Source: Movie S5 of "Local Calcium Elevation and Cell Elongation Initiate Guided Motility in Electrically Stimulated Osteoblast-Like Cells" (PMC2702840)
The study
The authors expose two osteogenic cell types, primary rat calvarial osteoblasts and human SaOS-2 cells, to direct-current electric fields in a channel slide, and study cell shape, movement, cytoskeleton and intracellular calcium.

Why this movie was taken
It looks at the early response of living calvarial osteoblasts (from fetal rat skull) to the field. It is a single-panel differential interference contrast (DIC) time-lapse; there is no fluorescent marker, and the grey relief shows the cells' outlines and surface. The + label at the top marks the anode side and the − label at the bottom the cathode side, so the field runs vertically in the picture. The field was switched on and off, for 5 min and 1 min respectively; an "off" label appears in at least some frames. The matching figure uses 10 V/cm, but the strength for this movie is not stated. The frame interval and total duration are not given; the scale bar at lower right is not legible.

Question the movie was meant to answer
Do the shape and position of calvarial osteoblasts change when the field is switched on and off, and if so, is there any relation to the field's direction?

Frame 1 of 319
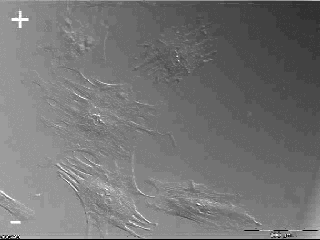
Calvarial osteoblasts, the cells that build the skull's bone, lie here as flat, adherent cells. Such cells normally hold their shape by balancing actin-driven protrusion at the edge against actomyosin tension, which stress fibres transmit to the substrate through focal adhesions. A direct-current field could bias that balance: in other cells it redistributes charged membrane proteins and shifts membrane potential oppositely on the anode- and cathode-facing sides, altering calcium entry, contractility and protrusion. Switching the field on and off tests whether osteoblasts retract, extend or reorient relative to its axis, and whether they recover.

At the start the cells are well spread and show no common alignment with the field. The large central cell and the two below it are elongated obliquely, with long parallel ridges that are probably stress fibres or tension-drawn membrane folds, while the cell nearer the anode spreads radially with a spiky margin and no dominant axis. Smooth concave arcs between the lower cells suggest edges under tension between adhesion sites, and the central cell extends a thin, bent process into open space. No "off" label is visible, but one frame cannot establish how long the field has acted, so this is a reference state, not necessarily an unstimulated one.

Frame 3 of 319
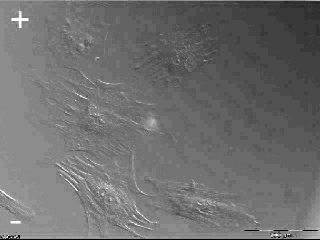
The osteoblasts are still holding their spread shapes, with no net retraction, extension or turning toward either electrode. The concave arcs between the central and lower cells, the parallel ridges of the lower cells and the spiky margin of the radially spread cell all keep essentially the same positions. Adhesions and cortical tension therefore probably remain balanced, and any field effect on membrane potential or calcium has not yet become a visible change of shape. Because the frame interval and field state are unknown, this does not show that the cells are insensitive.

In the lower cell, the nuclear region with rounded inclusions, probably nucleoli, is easier to see, and the central cell's bent process is fainter. Both changes appear together in a single step, so a small focus shift explains them better than nuclear movement or process withdrawal. The blurred bright body beside that process is probably floating material above the cell layer, not a bleb, since no cell edge deforms around it.

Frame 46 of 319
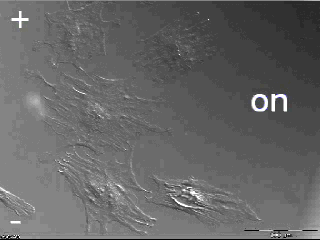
The osteoblasts respond to the field, now labelled on, first in position and then in shape. Soon after the label appears, all the cells, anchored tips included, shift toward the anode by a similar small amount, about one twenty-fifth of the cathode-side cell's length, and then stop. This start and plateau are unlike steady stage drift, and migration would differ from cell to cell, so the shift is probably linked to the field. A small movement of the whole slide cannot be excluded, because no fixed mark lies on the substrate.

The cells then start to pull inward, unevenly. The elongated cell on the cathode side responds most: its folds deepen steadily and a thick ridge rises beside its centre, while its far tip stays attached. The thickening builds up gradually and is strongest in this one cell, so focus alone is an unlikely cause. Actomyosin is probably tightening the cell body against adhesions that still hold, perhaps after field-driven calcium entry, though nothing here reports calcium.

The neighbouring lower cell's anode-facing edge breaks into narrow, beaded tips, and the central cell's thin process ends closer to the cell body, both consistent with edges withdrawing between the remaining adhesions. Long axes are essentially unchanged. Without an off period, spontaneous contraction cannot be excluded.

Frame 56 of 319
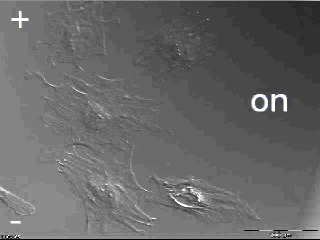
The osteoblasts hold their partly contracted state while the field stays on, with no further clear withdrawal, extension or turning. The cathode-side cell keeps its far tip anchored and its thick curved ridge, which now borders a more distinct, probably nuclear, region. Its neighbour's beaded tips also stay in place. Contractile tension therefore probably remains matched by the surviving adhesions, so the cells are tightening against fixed anchor points rather than migrating toward either electrode.

Surface folds soften in several cells, including the narrow cell at the cathode-side margin, and the central cell's nuclear region looks different. These changes arrive together in one step, with little change before or after, so a focus shift or recording gap explains them better than gradual relaxation. The blurred body beside the central cell vanishes in the same step without any edge deforming, which supports floating material. With no off period seen here, dependence on the field remains untested.

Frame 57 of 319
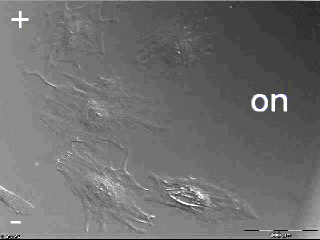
The osteoblasts withdraw thin edges where the central cell meets the lower one. The central cell's cathode-facing margin now stands out as a scalloped edge, and the concave arc joining the two cells bows sharply inward, with one end barely touching the central cell and the other still attached. A smooth patch has appeared between that margin and the lower cell's edge, probably substrate exposed as thin, overlapping lamellae pulled back. This fits actomyosin tension peeling membrane from weak adhesions while stronger ones hold the corners.

The cathode-side cell's body does not tighten further: its curved ridge loses height and the space inside it breaks into lower, parallel folds, which suggests the first slight relaxation of its body. The radially spread anode-side cell has a fainter margin, which could be thinning or focus.

The background brightens abruptly in this same image, reversing the darkening that accompanied the start of the field. The field may therefore have just been switched off although the label still reads on, which would put edge withdrawal and body relaxation together at the switch. A slight shift toward the anode, shared by all cells, is not retraction. The long axes remain oblique, with no reorientation to the field.

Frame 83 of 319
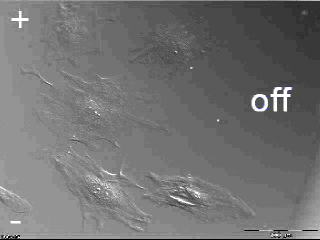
The osteoblasts lose a mechanical link, and they do not return to their starting shapes. The strand that barely joined the central cell to the lower one parts in the next new image, shortly before the off label appears. The background is already bright by then, so the field has probably stopped and the label lags. The central cell's scalloped margin now ends freely, while the lower cell keeps a short spike pointing at the gap, set on a taut arc between anchors that brightens as the edge gathers. The spike then shortens only slightly. Accumulated tension probably outlasted a weak contact.

In the cathode-side cell, the folds merge into one straight, lower ridge while the tip stays anchored, so its body probably relaxes a little even as the neighbouring edges withdraw. A faint fringe beside the lower cell's anode-facing corner could be a thin lamella re-spreading, but its contrast is too weak to confirm this.

All cells first move slightly further toward the anode together and then partly return, too uniformly to be migration. No cell reorients. A pause therefore leaves the withdrawn edges withdrawn, as expected if adhesions remodel slowly, while cell-body tension may respond sooner.

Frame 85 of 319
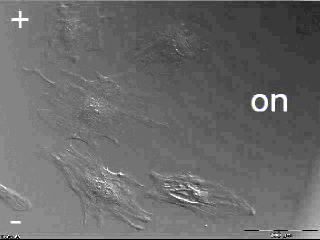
The osteoblasts resume inward pulling as the field comes back on, with the clearest change along a free edge. The lower cell's spike, left where its strand to the central cell parted, is gone, and its base is now a thick, bright rim along the taut arc. The remnant has probably been drawn into the cortex, with actomyosin bunching the edge between anchors that still hold.

In the cathode-side cell, the single straight ridge gives way to a bowed pair of folds around a central, probably nuclear, region, resembling its earlier field-on shape, while the far tip stays fixed. The gain in relief is still small and the tip sharpens with it, so focus may contribute.

All cells step toward the anode together, by the same small amount, and the background darkens again, as happened when the field first came on. Equal movement of separate cells and their tips is not migration, and its return at the switch makes random stage drift unlikely. It may be a field-linked displacement of the cells or a small movement of the whole slide. No axis turns. One cycle cannot prove that the field caused the shape changes.

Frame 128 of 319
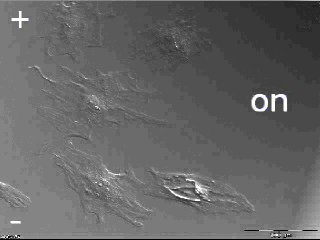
The osteoblasts contract further during this field-on stretch, and the central cell now withdraws most. Its outer tip shortens and hooks while its margin sharpens into spikes joined by concave arcs. Its cathode-facing scallop creeps toward the nucleus and, late in the interval, disappears, leaving the edge nearer the cell body. The long process on the opposite side keeps its place. Actomyosin is probably peeling thin lamella off weak adhesions while strong ones persist as corners. The anode-side cell beside the radially spread one shows similar arcs between fixed corners.

In the cathode-side cell, the paired folds do not rise at once. They stay low at first, climb over two successive images to steep ridges around the presumed nucleus, and then hold. This delay suggests the body builds tension gradually after the field returns, bunching up between fixed ends. The lower cell is not simply shrinking: a thin lobe seems to extend beside its taut rim, perhaps local re-spreading.

The cells' shared anodeward shift continues briefly after the switch and then stops, again equally in all of them. Margins facing both electrodes withdraw, and this could narrow cells along the field, but no long axis has clearly turned.

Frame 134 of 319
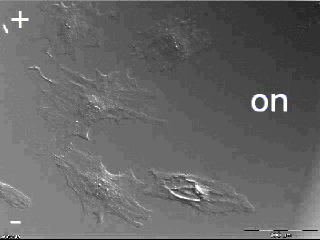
The osteoblasts keep tightening with the field on, again by pulling thin edges in between fixed anchors. In the central cell, the cathode-facing lamella draws up into one continuous concave arc, from its shortened outer process to a corner that still points at the lower cell and now carries a bright, steep rim. Cortical actomyosin has probably gathered the edge there while a strong adhesion holds the corner. The bent process on the opposite side does not move, so the cell is narrowing locally rather than migrating.

The anode-side cell beside the radially spread one also loses part of its straight side margin, and its cathode-facing corner sharpens. The lower cell's flank becomes more scalloped, and its lobe beside the taut rim shows no further growth, which weakens the earlier hint of re-spreading. The cathode-side cell's ridges barely change, so its contraction has probably plateaued.

Most of this appears over one or two frames after a quiet stretch, so a recording gap may exaggerate its speed. No long axis has clearly turned.

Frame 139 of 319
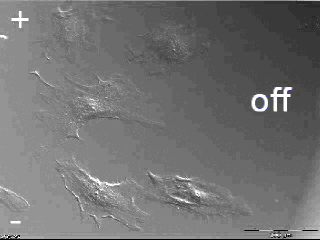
The osteoblasts withdraw thin edges sharply as the field goes off. The lower cell changes most. In the first off image its thin anode-facing lamella has drawn back into one long, bright rim, and in the next its cathode-facing flank pulls into deep concave arcs between pointed anchors. Actomyosin tension probably outlasts the stimulus, or the switch itself releases adhesions; these images cannot separate the two. With both flanks drawn in, the cell narrows along its existing oblique axis rather than rotating.

In the central cell, the arc deepens and smooths as its corner slips back from the gap, so that anchor was not fixed. The bent process on the opposite side also loses part of its hooked tip.

The cathode-side cell instead lowers its ridges, as in the previous off period, which makes partial relaxation of its body more plausible. Its far tip blurs too, however, so defocus may contribute.

All cells step back toward the cathode together, by about as much as they stepped toward the anode when the field last came on. The lower cell appears to move further because its edge also retracts. A reversible, equal displacement tied to the switch is neither migration nor random drift, though movement of the whole slide remains possible.

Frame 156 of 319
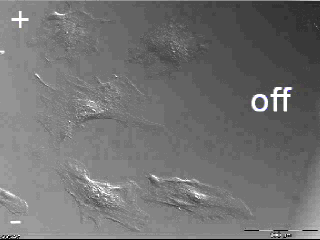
The osteoblasts switch from retraction to partial re-spreading as the off period continues. The central cell's pointed corner first loses its steep rim, then broadens into a ruffled edge. The lower cell's cathode-facing arcs soften and, last, give way to thin, frayed lamella filling in between its spikes. The anode-side cell beside the radially spread one also regains a fuller margin. With tension easing, actin-driven protrusion probably wins again, using anchors and retraction fibres as tracks.

In the cathode-side cell, the paired folds flatten around the presumed nucleus. The narrow cell at the cathode-side margin becomes sharper over the same images, so a general loss of focus does not explain this, and partial relaxation is now the better reading. Its edge does the opposite of its body: the anode-facing margin gathers into a thick rim and the corner nearest the lower cell becomes a knob, probably thin membrane rolled up as an adhesion let go.

Recovery is incomplete: the central cell's large arc, part of the lower cell's anode-facing rim and the broken link all remain. The shared cathodeward shift continues a little and then stops, and no axis turns. The delay before re-spreading suggests that edge tension decays slowly after the field stops.

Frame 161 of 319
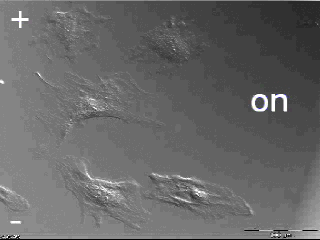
The osteoblasts return from re-spreading to contraction as the field comes back on. In the cathode-side cell, paired folds rise again around the presumed nucleus and the edge near its anchored far tip thickens. Its body has now lost relief in two off periods and regained it at both switches back on. This repetition makes a field-linked change in actomyosin tension more likely than spontaneous contraction, although sharper focus may exaggerate the relief.

The lower cell loses some of the frayed lamella that had begun filling its cathode-facing flank, leaving distinct spikes separated by concave gaps, while its anode-facing rim tightens into a cleaner arc between corners. The central cell's broadened, ruffled corner narrows back to a point, so its recent protrusion was probably poorly anchored.

All cells step toward the anode together as the background darkens, undoing part of the cathodeward shift of the pause. This has now accompanied every switch on, so it is linked to the field rather than to random drift, but it is too uniform across cells and tips to be migration. The bent process and all long axes hold otherwise.

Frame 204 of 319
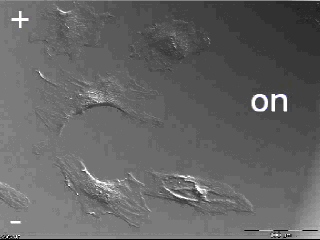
The osteoblasts tighten further under the field, but the lower cell first protrudes. Early in this interval a thin lamella spreads beyond its anode-facing rim, and a small ridged spike appears at the corner nearest the cathode-side cell. The lamella's edge then becomes a smooth arc, brightens along its length and, late, collapses onto the cell body as a thick, beaded rim, while the spike stays put. Actin-driven protrusion therefore continues with the field on, but actomyosin probably gathers the new edge wherever adhesions are too weak to hold it.

The central cell's arc deepens gradually toward its nucleus while its outer process stays fixed, so tension bends the edge between anchors. In the cathode-side cell, the folds steepen into an eye-shaped pair around the presumed nucleus and then hold, leaving thin lamella outside them; its body bunches up without shortening. The anode-side cells' sharper margins come late, perhaps through focus.

The retracting arcs face opposite electrodes, and no axis turns, so contraction shows no simple polarity toward one electrode.

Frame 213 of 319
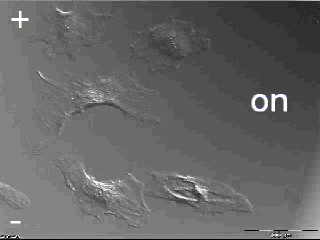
The osteoblasts pass from tightening to partial re-spreading while the field stays on, most clearly in the lower cell. The branched outer end of its anode-facing rim loses its thick relief first, leaving a tapered edge with thin lamella beside it. The beaded tips on its cathode-facing flank then blend into a smoother margin, and the corner farthest toward the cathode broadens. Tension along these edges has probably eased enough for actin-driven protrusion to fill in between anchors that remain attached. The collapse seen earlier was therefore partly reversible without a pause: the background keeps its field-on level and the cells keep their field-on position, so an unrecorded switch is unlikely.

The central cell's large arc holds, so relaxation is local. A fine line on its flank fades and returns, so focus is shifting. The cathode-side cell keeps its eye-shaped folds, only slightly softer, and its anchored tip.

Thin edges thus protrude and retract during continuous field, whereas the cell-body folds have so far kept to the switch. No axis turns.

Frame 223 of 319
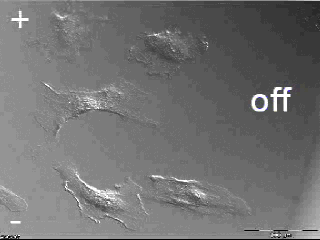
The osteoblasts withdraw thin edges in two successive images as the field goes off. The first comes a few frames before the off label, but the background brightens and all cells step toward the cathode in it, exactly as at the previous switch off, so the label probably lags. In this image the central cell draws its anode-facing margin into a concave edge and the bent process on that side straightens and shortens, so this long-lived anchor is now giving way. The lower cell's anode-facing arc becomes a thick rim. The cathode-side cell loses its eye-shaped folds at the same moment, which supports the view that its body relaxes when the field stops.

The shapes then hold while the label alternates. In the second image, the lower cell's cathode-facing flank and the cathode-side cell's anode-facing edge gather into bright rims, and the radially spread cell, which borders open substrate, loses much of its anode-facing lamella. Actomyosin is probably rolling up thin edges as adhesions release, just as the cell bodies lose tension.

The shared step repeats that of the earlier pause, so it is not random drift, but the uneven narrowing is real retraction. Margins facing both electrodes withdraw, and no axis turns.

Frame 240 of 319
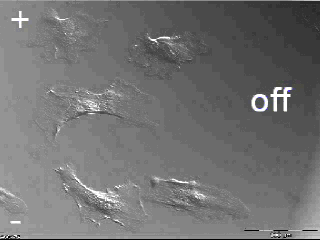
The osteoblasts split into opposite behaviours during this off period: some edges relax while others keep contracting. In the lower cell, the rolled rim along its cathode-facing flank breaks into beaded, frayed spikes with thin lamella between them, and small ruffles appear along its anode-facing lobe. Cortical tension has probably eased there, letting actin-driven protrusion restart between anchors, although the outline barely expands.

The radially spread cell bordering open substrate does the reverse. Its anode-facing edge, which had begun to gather at the switch, builds image by image into a thick ridge, so its actomyosin is probably still bunching up membrane. The central cell's anode-facing process also keeps shortening to a small point, while its large arc holds. The cathode-side cell's body stays flat and keeps its rim, and its near corner becomes a blunt knob, perhaps retracted membrane.

Turning the field off therefore does not set one common state at the edges; local adhesion and tension probably decide. The cathodeward shift that began at the switch continues slightly in all cells and then stops, as in the previous pause. No axis turns.

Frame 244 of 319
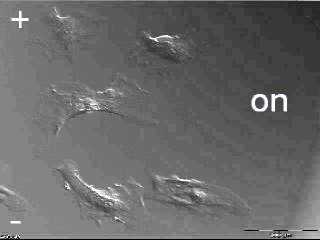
The osteoblasts tighten again as the field comes back on, bunching up their bodies more than moving their outer ends. In the cathode-side cell, folds rise around the presumed nucleus for the third time at a switch back on, while its far tip stays anchored. Since the folds also fell at each switch off, this repetition supports a field-linked rise in actomyosin tension. The radially spread cell bordering open substrate steepens behind its ridge as its surrounding lamella thins. Its anode-side neighbour narrows to a ridged core with a sharp anode-facing spike.

The lower cell again does something different: a thin, rounded lobe appears at its anode-facing corner, probably actin-driven protrusion, while its concave rim stays taut. The central cell's large arc holds.

The cells again step toward the anode together as the background darkens, as at every earlier switch on. The displacement is nearly equal in all but the reshaping radially spread cell, so it is switch-linked but not migration. A change of focus at the switch may exaggerate some of the relief. No axis turns.

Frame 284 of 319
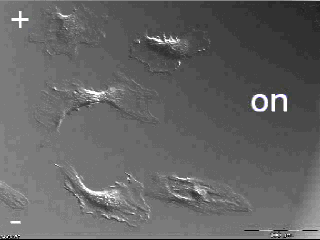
The osteoblasts now contract and spread at once under a continuing field: their bodies bunch up while thin lamella persists or advances around them. In the lower cell, the rounded anode-facing lobe collapses early to a thin spike, so that protrusion was poorly anchored. Its cathode-facing flank then fills in between spikes to a nearly continuous, ruffled margin, as its opposite rim draws into a deeper arc. Actomyosin probably dominates one edge and actin-driven protrusion the other.

The central cell tightens into a narrow waist of bright, fibrous ridges between anchored ends that reach across the field, so it narrows along the field axis without rotating. The radially spread cell bordering open substrate has lost its radial form: a broad, scalloped lamella faces the cathode, while its thick anode-facing ridge breaks late into comb-like folds, perhaps as tension redistributes. It now lies mainly across the field.

Its anode-side neighbour regains a wide lobed margin where faint traces already lay, so that cell's earlier narrowing was probably partly defocus. The cathode-side cell's folds close around the presumed nucleus, but its near knob flattens and its far tip holds. The shared anodeward shift ends early, and the later changes are therefore reshaping in place.

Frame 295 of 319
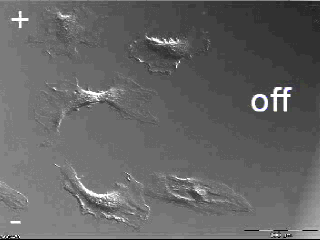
The osteoblasts hold their shapes as the off label appears, then withdraw thin lamella in one image and stay there. The central cell's ruffled anode-facing margin draws in beside its waist, leaving separate spikes joined by concave arcs, probably retraction fibres held by the strongest adhesions. In the formerly radial cell bordering open substrate, the cathode-facing lamella notches on both flanks, leaving a squared lobe with bright, gathered corners. The lower cell's cathode-facing flank also rolls into a smoother, brighter rim near its narrow end.

The field has probably not stopped yet. Neither the brighter background nor the shared cathodeward step seen at earlier switches off has appeared, and the cathode-side cell keeps its folds with little softening, so the label probably runs ahead of the switch. On this reading, actomyosin tension is still peeling weakly attached edges late in a field-on period, and the persistent folds do not count against a link between body tension and the field.

The fainter margin of the anode-side neighbour could be focus. Margins facing both electrodes retract, and no axis turns.

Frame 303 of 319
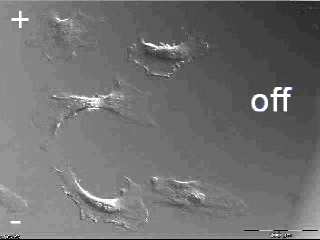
The osteoblasts now show the changes that have marked each switch off, although the label changed earlier: the background brightens, all cells step toward the cathode together, and the cathode-side cell's folds flatten around the presumed nucleus in the same image. The body therefore relaxes promptly once the field has probably stopped, rather than after a delay. Its far tip is still fairly sharp at that moment and blurs more later, so focus alone does not explain the loss.

Thin edges respond in opposite ways. The central cell first loses the main spike on its anode-facing edge, and the concave margin there then straightens into a long, taut ridge lying across the field. Actomyosin has probably pulled in a weakly held retraction fibre and redrawn the edge between more distant anchors. This is local narrowing, not cell rotation. The lower cell's anode-facing rim also becomes a smoother, more deeply bowed arc.

The lower cell's cathode-facing rim frays into small beads, and the notched flank of the formerly radial cell bordering open substrate becomes more even, both consistent with easing tension and limited re-spreading. The equal cathodeward step matches earlier pauses, so it is switch-linked rather than drift.

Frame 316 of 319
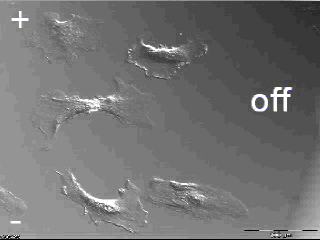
The osteoblasts stay mixed late in the pause, but relaxation now reaches the central cell while the lower cell withdraws again. The central cell's long, taut anode-facing ridge breaks gradually into a beaded, ruffled edge, and thin lamella appears beyond it on the side of the outer process. Cortical tension there has probably eased enough for actin-driven protrusion to resume. The bright fibrous waist and large arc persist, so recovery is confined to the edge.

In the cathode-side cell, the blunt near knob flattens into a broader margin, consistent with retracted membrane being spread out again. Some relief returns near its anode-facing edge, partly through sharper focus, but the paired folds do not re-form. The lower cell's beaded cathode-facing flank draws in late, leaving concave arcs between pointed anchors, so the fraying seen earlier did not lead to lasting re-spreading.

The margin of the anode-side neighbour and the cathode-side cell's tip sharpen together, which suggests refocusing rather than growth. The shared cathodeward shift continues slightly and then stops. Removing the field thus lets body folds and position recover readily, but edges only partly and locally, without restoring the starting shapes. No axis turns in this interval.

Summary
Osteoblasts hold their shape by balancing actin-driven protrusion against actomyosin tension carried by adhesions. Here the field altered that balance on two time scales. Reversibly, at each switch on all cells stepped slightly toward the anode, and folds rose on the cathode-side cell's body, immediately or after a few images; at later switches off the cells stepped back and the folds flattened. Cumulatively, thin edges withdrew and did not recover. The cells began broad and thinly spread (frame 1). By frame 46 (on) folds had deepened. The strand joining the central and lower cells parted at 62, a large arc was carved into the central cell by 134, and thin edges rolled into bright rims around the switches off (57–62, 137–139, 215–223, 297–303). Re-spreading was partial (156, 213, 240). By 316 the central cell had a narrow fibrous waist. Calcium, myosin and adhesions were not visualised.

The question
Yes, shape and position both change with switching, along the field axis. At switch on the whole group moves anodeward, by about 3–4% of the cathode-side cell's length, and returns cathodeward at the pauses from 137, 215 and 297; the first pause is less clear. Earlier I called this drift, but it is locked to the switch and reverses with it. Calvarial osteoblasts migrate cathodally in other work [PMC3042415], so this shift opposes migration. In the companion SaOS-2 movie, folds also appear and vanish with switching, but the shift is cathodeward. Because all cells and their tips move almost equally, and brightness changes too, slide movement may contribute; no substrate mark excludes it. The labels run late at 57 and 215 and early at 287, judged by the background and position steps.

Slow reshaping also relates to the field: the central cell narrows along it, the initially radial cell bordering open substrate comes to lie nearly across it, and the lower cell's axis turns partway, through uneven retraction. The cathode-side cell lay mostly across it from the start. Beyond the shared shift, the central and lower bodies separate, so there is no common net migration. There is no unstimulated control.

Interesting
First, body and edge respond oppositely at switch off: folds flatten while thin lamella rolls up. Body tension may fall quickly while weak adhesions release. I am fairly sure of the pattern, less of the cause; imaging myosin and paxillin with focus lock and ROCK inhibition would test it.

Second, the cell bordering open substrate gathered a thick anode-facing ridge while keeping broad cathode-facing lamella (240, 316). This could be early front–rear polarity toward the cathode. Confidence is low: it is one cell, and the central cell's large arc faces the cathode. Reversing the field would test it.

Third, neighbours drew apart after their link broke (62–316). Losing a tensile contact may let each cell contract independently; cutting such links by laser without a field would test it. Beads fixed to the substrate would show whether the shared shift is made by the cells.

